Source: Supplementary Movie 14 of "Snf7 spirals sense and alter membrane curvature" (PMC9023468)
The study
The authors use high-speed atomic force microscopy (HS-AFM) to film purified budding yeast Snf7, an ESCRT-III protein that polymerises into filaments and spirals on lipid bilayers. They compare flat rigid, undulated and soft supports to test how spirals and membrane shape affect each other. There are no cells.

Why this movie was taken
It follows one individual Snf7 spiral on a DOPC/DOPS (6:4) bilayer laid on a soft PDMS layer (about 10 µm thick), which, unlike mica, can yield. Snf7 is the only protein; it was added at about 3 µM. There is no fluorescent marker: grey level is surface height, normally brighter for higher. The left panel is the time-lapse, with a clock in seconds (0 to 259 s, about one frame per second). Two further panels, present at the end, are averages over the periods printed above them (0-167 s and 168-259 s). Scale bar 100 nm. Horizontal streaks may be scanning noise.

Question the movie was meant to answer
Does the spiral's shape or height profile stay the same or change over time on a soft support, and if it changes, where in the spiral and when?

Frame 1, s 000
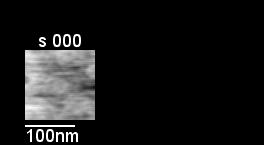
Snf7 is the main filament-forming subunit of the ESCRT-III machinery, which constricts and cuts membranes from the inside of their necks. From other work, Snf7 monomers open at the membrane, bind acidic lipids such as the DOPS here, and polymerise into filaments that curl into flat spirals. Because the filament has a preferred curvature, inner turns are thought to be overbent and outer turns underbent, so a spiral stores elastic energy like a watch spring. On rigid mica the bilayer cannot follow that stress. On PDMS it can yield, so the experiment asks whether one spiral, with no Vps4 or partner subunits to remodel it, stays flat or changes its height profile.

At the start, the assembly shows no clear out-of-plane deformation. The field, about 140 nm wide, holds a modestly raised central patch partly bordered by lower, broken arcs, with higher material toward the edges. The patch is probably the middle of the spiral and the higher material its outer turns or neighbouring polymer, but individual filaments are not resolved, and scan streaks make single-frame height differences of this size unreliable. The centre is neither a distinct peak nor a pit, which gives a baseline for later frames.

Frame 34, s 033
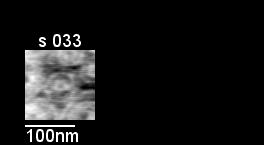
The Snf7 assembly now shows as a spiral: a small closed-looking inner ring, roughly 30 nm across, lies inside at least one partial outer turn of about 50-55 nm, with a lower groove between them. The ring is clear by 11 s, blurs at 16 s and returns in the same place by 22 s. It was therefore probably there from the start and became readable as imaging improved, rather than polymerising in this interval. A small dip inside the ring comes and goes, so it may be the spiral's open centre only partly reached by the tip.

Deeper gaps around the spiral stay in place, and curved filaments appear beyond them. These gaps are probably membrane left uncovered between neighbouring spirals, so much of the higher edge material is likely neighbouring polymer.

The inner ring stands slightly but consistently above the outer turn, and this difference does not grow. The flat-looking spiral may therefore already carry a small central elevation, or its tightly wound inner turn may simply sit higher under the tip. If stored elastic stress is pushing on the soft support, it has not yet produced a change in height.

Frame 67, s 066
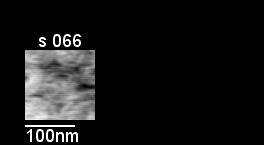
The Snf7 spiral changes shape at its rim while its core stays put. At about 36-38 s, the outer turn moves outward by some 8-10 nm on one flank away from the triangular gap, from about 26 to 35 nm from the spiral's centre, and it is still there at 66 s. The rest of the outer turn and the neighbours hardly move, so this is not drift. The underbent outer turn has probably flexed or slid toward a neighbour, although a new arc of filament joining there while the old one left would look the same.

The small inner turn keeps its place through about 55 s, with its central dip clearest at 44-50 s, which supports an open centre. By 60-66 s the ring is hard to trace, but the triangular gap also fades by 66 s, so poorer tip tracking is likelier than disassembly. The ring stays slightly above the outer turn, so its prominence at 44 s, when the gaps also look deeper, is not a new rise.

Curved Snf7 filaments flank the triangular gap around 50-55 s, strengthening the view that it is membrane between packed spirals. The rim's jump shows that this crowding leaves some room for movement. With no Vps4 present, the movement cannot be ATP-driven subunit turnover.

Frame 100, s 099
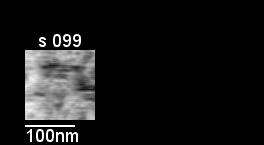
The Snf7 spiral keeps its core while its rim proves mobile. The inner ring that was hard to trace at 66 s is back in the same place by 82 s, about 30 nm across with a small central dip. That supports poor tip tracking over disassembly, since loss and exact rebuilding of the same turn within seconds is unlikely. The wider turn around it, roughly 60 nm across at 82 s, still takes the outward course reached in the previous interval. On that flank it lies about 35 nm from the centre until about 91 s, then back at 26-30 nm from 92 to 99 s. The outer turn therefore probably flexes between two positions, which argues against steady growth at the rim.

A neighbouring spiral with its own concentric turns is also visible across the upper gap at 82-94 s, direct support for a crowded lattice in which neighbours may restrain each other's expansion.

The inner ring stands above the outer turn, most plainly at 82-88 s and less so at 94 s, and by 99 s the turns are blurred again. Because the gaps also look deepest at 82-88 s, this is probably sharper tracking. The ring's usual slight elevation has not increased.

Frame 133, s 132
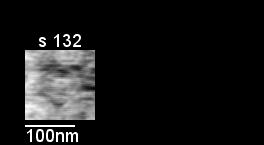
The Snf7 spiral's core is stable here, while its outer turn keeps rearranging without net growth. The inner turn is unreadable at 104 s but back in the same place within a second or two, and clear again at 116 s, about 30 nm across around a small central dip. This repeated return to one position and size fits a stable polymer, as expected without Vps4, though exchange of single subunits would go unseen.

The rim behaves differently. By 104-107 s the flank that had drawn in at 92-99 s lies wide again, at about 34 nm from the centre. From about 113 to 121 s, the other flank away from the triangular gap also lies mostly wider, at 35-38 nm instead of about 25 nm, before coming back. The outer turn is probably loosely held and flexes, or fluctuating arcs of filament attach and leave.

The neighbours are well resolved: from 110 to 126 s, concentric Snf7 turns curve away on both sides of the triangular gap. Three rounded spirals packed together would leave just such a gap, so neighbours probably limit how far the followed spiral can expand.

The centre looks broader and its dip shallower at 126 s, but the dip is back at 128-129 s. By 132 s only a vague raised patch remains, so these are probably lapses in tracking, and the soft support shows no lasting central deformation.

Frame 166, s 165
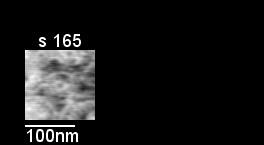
The Snf7 spiral comes through this interval with its architecture intact, and still without a lasting change in its height profile. At 143 s its outer turn arches over a broad, smooth centre with no clear dip. By 163-165 s the small inner ring is resolved again in its usual place, with a shallow central dip and a groove separating it from the outer turn. The smooth centre was therefore a passing state or poor tracking, not a persistent dome.

Between 148 and 160 s the turns, the neighbours and the membrane gaps all fade together, so the tip probably lost the surface; the polymer did not come apart and rebuild.

The inner ring's slight elevation over the outer turn shrinks during the blur, when the whole field loses contrast, and is visible again by 165 s. The core has therefore probably kept the profile it had from the beginning. If the spiral stores elastic stress, the filament's stiffness, membrane adhesion and the packed neighbours, whose curved turns reappear around the triangular gap, are probably still holding it in this nearly flat state, even on this yielding support.

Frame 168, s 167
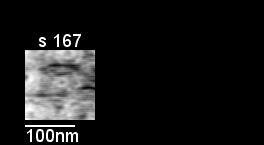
The Snf7 spiral does not visibly change over these two seconds. Its inner turn keeps its place and its size of about 30 nm. The central dip is shallow at 165 s, faint at 166 s and crisp at 167 s, which supports an open-centred turn that has neither closed nor domed upward. The outer turn is harder to follow at 167 s. The upper gap also shrinks to thin lines along the scan direction, so this is probably uneven tip tracking rather than loss of filament.

The inner turn stands slightly above the outer turn, by about as much as it has on average since the start. This is the end of the first averaging period, so it serves as the reference state: an intact spiral, hemmed in by neighbours, with a slightly raised inner turn and no sign of a gradual rise or fall. If stored elastic stress is to deform the soft support, that has yet to show.

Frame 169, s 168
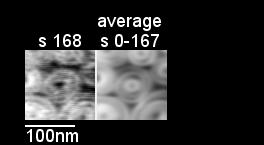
The centre of the Snf7 spiral has dropped abruptly: between 167 and 168 s, the small inner ring with its shallow dip gives way to a pit about 15-20 nm across, roughly as deep as the bare-membrane gaps. Those gaps also look deeper at 168 s, so sharper tip tracking contributes. But earlier well-tracked frames showed an inner ring here, not a pit. The pit lies within the footprint of the former ring, and the outer turn and neighbours remain, so the change at this moment is confined to the core.

The 0-167 s average confirms the state that was lost: an inner turn about 30 nm across, with a faint central dip and slightly higher than the outer turn, inside an uneven outer turn about 55 nm across at its narrowest and nearly 70 nm at its widest.

Stress in the overbent inner turn may have been released by moving downward into the yielding support. Loss or displacement of that filament, exposing membrane, would also leave a pit, and one frame cannot separate these or establish persistence.

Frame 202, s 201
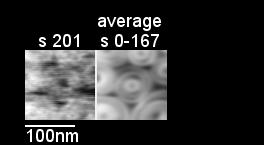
The drop at the core of the Snf7 spiral is persistent, and a second rearrangement follows it. The pit, about 20 nm wide at half its depth, is visible at 174, 184, 190 and 196 s, and the small inner ring does not return. It is fainter at 201 s, but neighbouring turns blur too, so poor tracking is likelier than recovery. At 174 s the pit is darkest while most surrounding gaps look shallow, so sharper tracking alone cannot explain it.

For the first 12 s the pit sits almost where the ring was, inside an intact-looking raised turn. At about 180-182 s the outer turn on one flank away from the triangular gap moves out, from about 26 to 36 nm from the original centre, and narrows the gap to the neighbouring spirals. The pit shifts by about 5 nm within two or three seconds, away from that flank, and both stay there through this interval. The neighbours hold their places, so the spiral itself has rearranged: with its core lowered, the remaining turns have probably relaxed to a new, less symmetric arrangement.

The fast drop and lasting new state resemble a snap between two mechanical states. The overbent inner turn has probably released stress by moving down with the membrane into the PDMS. The pit's depth at 174 s, apparently below the gaps, favours this over simple loss of filament, which should expose membrane at about gap level. However, narrow gaps may be under-reached by the tip, so detachment of the inner turn remains possible.

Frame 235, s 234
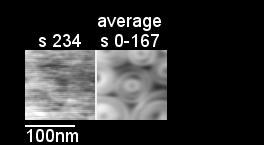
The Snf7 spiral stays in its new state, with a lowered core inside a raised turn. The pit is clear at 206, 218 and 223 s, still about 20 nm wide at half its depth and still in its shifted position, and the inner ring does not return. At 206 s a raised turn, roughly 45-50 nm across, surrounds it. The outward-shifted part of the outer turn can be followed to about 222 s before it is lost in the blur. The core fades at 212 s and again by 234 s, but the gaps and neighbours blur too, so this is probably poor tracking rather than recovery.

The pit neither widens nor refills over more than a minute, which argues against steady filament loss from the inner end and fits a fast switch into a stable state. The remaining turn probably acts as a collar around the lowered membrane, though one flexible enough to have shifted.

Depth alone cannot settle the mechanism here: at 206 s the pit is about level with the triangular gap, and at 223 s it is shallower than the deepest gap beside the spiral. Downward buckling into the PDMS remains plausible, but a single detachment of the inner turn is not excluded.

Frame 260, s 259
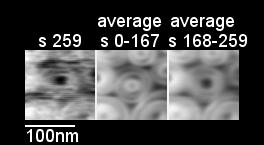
The Snf7 spiral ends the movie with its core still lowered, so the switch near 168 s is stable for at least 90 s. After the whole field blurs at 238 s, the pit returns by 240 s and through 246 s is nearly as deep below its collar as in the first half-minute after the switch. It is deep again at 259 s, without refilling or steadily widening.

The 168-259 s average confirms a change of state: a pit about 20 nm wide at half its depth replaces the raised inner ring, while the packed neighbours remain. The outer turn is fainter, partly because it changed position during this period. The pit is the lowest point in this average, but only slightly below the deepest gap, which modestly favours downward buckling. Still, the tip may under-reach the gaps, and loss of the inner turn is not excluded.

So the height changes late and abruptly at the core, and the surrounding turns then adjust sideways. Probably the overbent inner turn crossed an energy barrier and released stress into the yielding support, without Vps4 or other ESCRT-III subunits. In cells, such buckling could help start membrane deformation, but no budding or scission is seen here.

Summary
Snf7 polymerises on acidic bilayers into curved filaments that wind into spirals. From other work, inner turns are thought to be overbent and to store elastic energy. Here one spiral, packed among neighbours, kept the same core from about 11 to 167 s: an inner turn roughly 30 nm across with a small central dip, standing slightly above an outer turn 55-67 nm across. The ring's repeated fading and return in the same place fit poor tip tracking, not disassembly. The outer turn was less fixed: one flank moved outward by 8-10 nm at about 37 s, drew in at 92-99 s and moved out again, and another flank lay mostly wider at about 113-121 s.

At 168 s the raised inner ring gave way to a pit. The pit, about 20 nm wide at half its depth, persisted in well-tracked frames to 259 s, without refilling or steadily widening. At about 180-182 s the outer turn shifted outward by about 10 nm on one flank and the pit moved about 5 nm, while the neighbours stayed. The core therefore went from one long-lived state to another within about one frame, with no Vps4 or other ESCRT-III subunits, and the turns around it then rearranged. Probably the inner turn released stress by moving down with the membrane into the PDMS. Loss of that turn is not excluded from this movie alone, and no net growth, budding or scission was seen.

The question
The height profile changes late, abruptly and at the spiral's core; the in-plane shape of the outer turn changes several times, before and after. The movie answers where and when clearly, but the mechanism only partly. The centre is above the surrounding turns in every frame to 167 s and below them in every frame from 168 s. Frames at 165 and 167 s show the inner ring in place; 168 s shows the first pit; 174, 206, 223 and 259 s show that it persists. In the 168-259 s average the pit is only slightly below the deepest gap, so depth modestly favours downward buckling, but the tip may not reach the bottom of narrow gaps, and there is no calibrated height scale.

A sister movie from this study (Supplementary Movie 16) strengthens the buckling reading: there another Snf7 spiral's centre drops and recovers four times, each low state lasting about 2 to 28 s, which repeated loss and exact rebuilding of a turn would hardly produce. Other work is divided. Human CHMP4B, the Snf7 relative, flattened membranes and did not behave as a loaded spring (PMC7260177), and simulations argue that spring tension alone does not set whether a spiral buckles up or down (PMC6806514). The present movie is one spiral and one switch.

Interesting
1. The pit first forms almost where the ring was and shifts about 5 nm some 12 s later, together with the outward move of the outer turn. The switch may therefore have two steps: the core drops, then the turns around it relax sideways. Confidence is moderate for the order, since neighbours barely move, and low for the cause. Aligning many spirals on their own switch time would test whether a rim shift regularly follows a core drop.

2. The groove between the inner and outer turns, clear in the first average, is largely lost in the second, and raised material lies close around the pit from its first seconds. The inner turn may have relaxed outward into the collar, leaving an open centre, an alternative to buckling. Confidence is low, because the moving turns blur the average. Faster, higher-resolution imaging and calibrated depth against bare bilayer would separate these.

3. The outer turn hops between two positions on one flank well before the core drops. Such flexing may briefly change the confinement of the inner turn and so help trigger its switch, but no rim jump was resolved just before 168 s, when the field had been blurred. Confidence is moderate for the hops and low for any link. Spirals at varied packing and PDMS stiffness could show whether mobile rims switch more often.

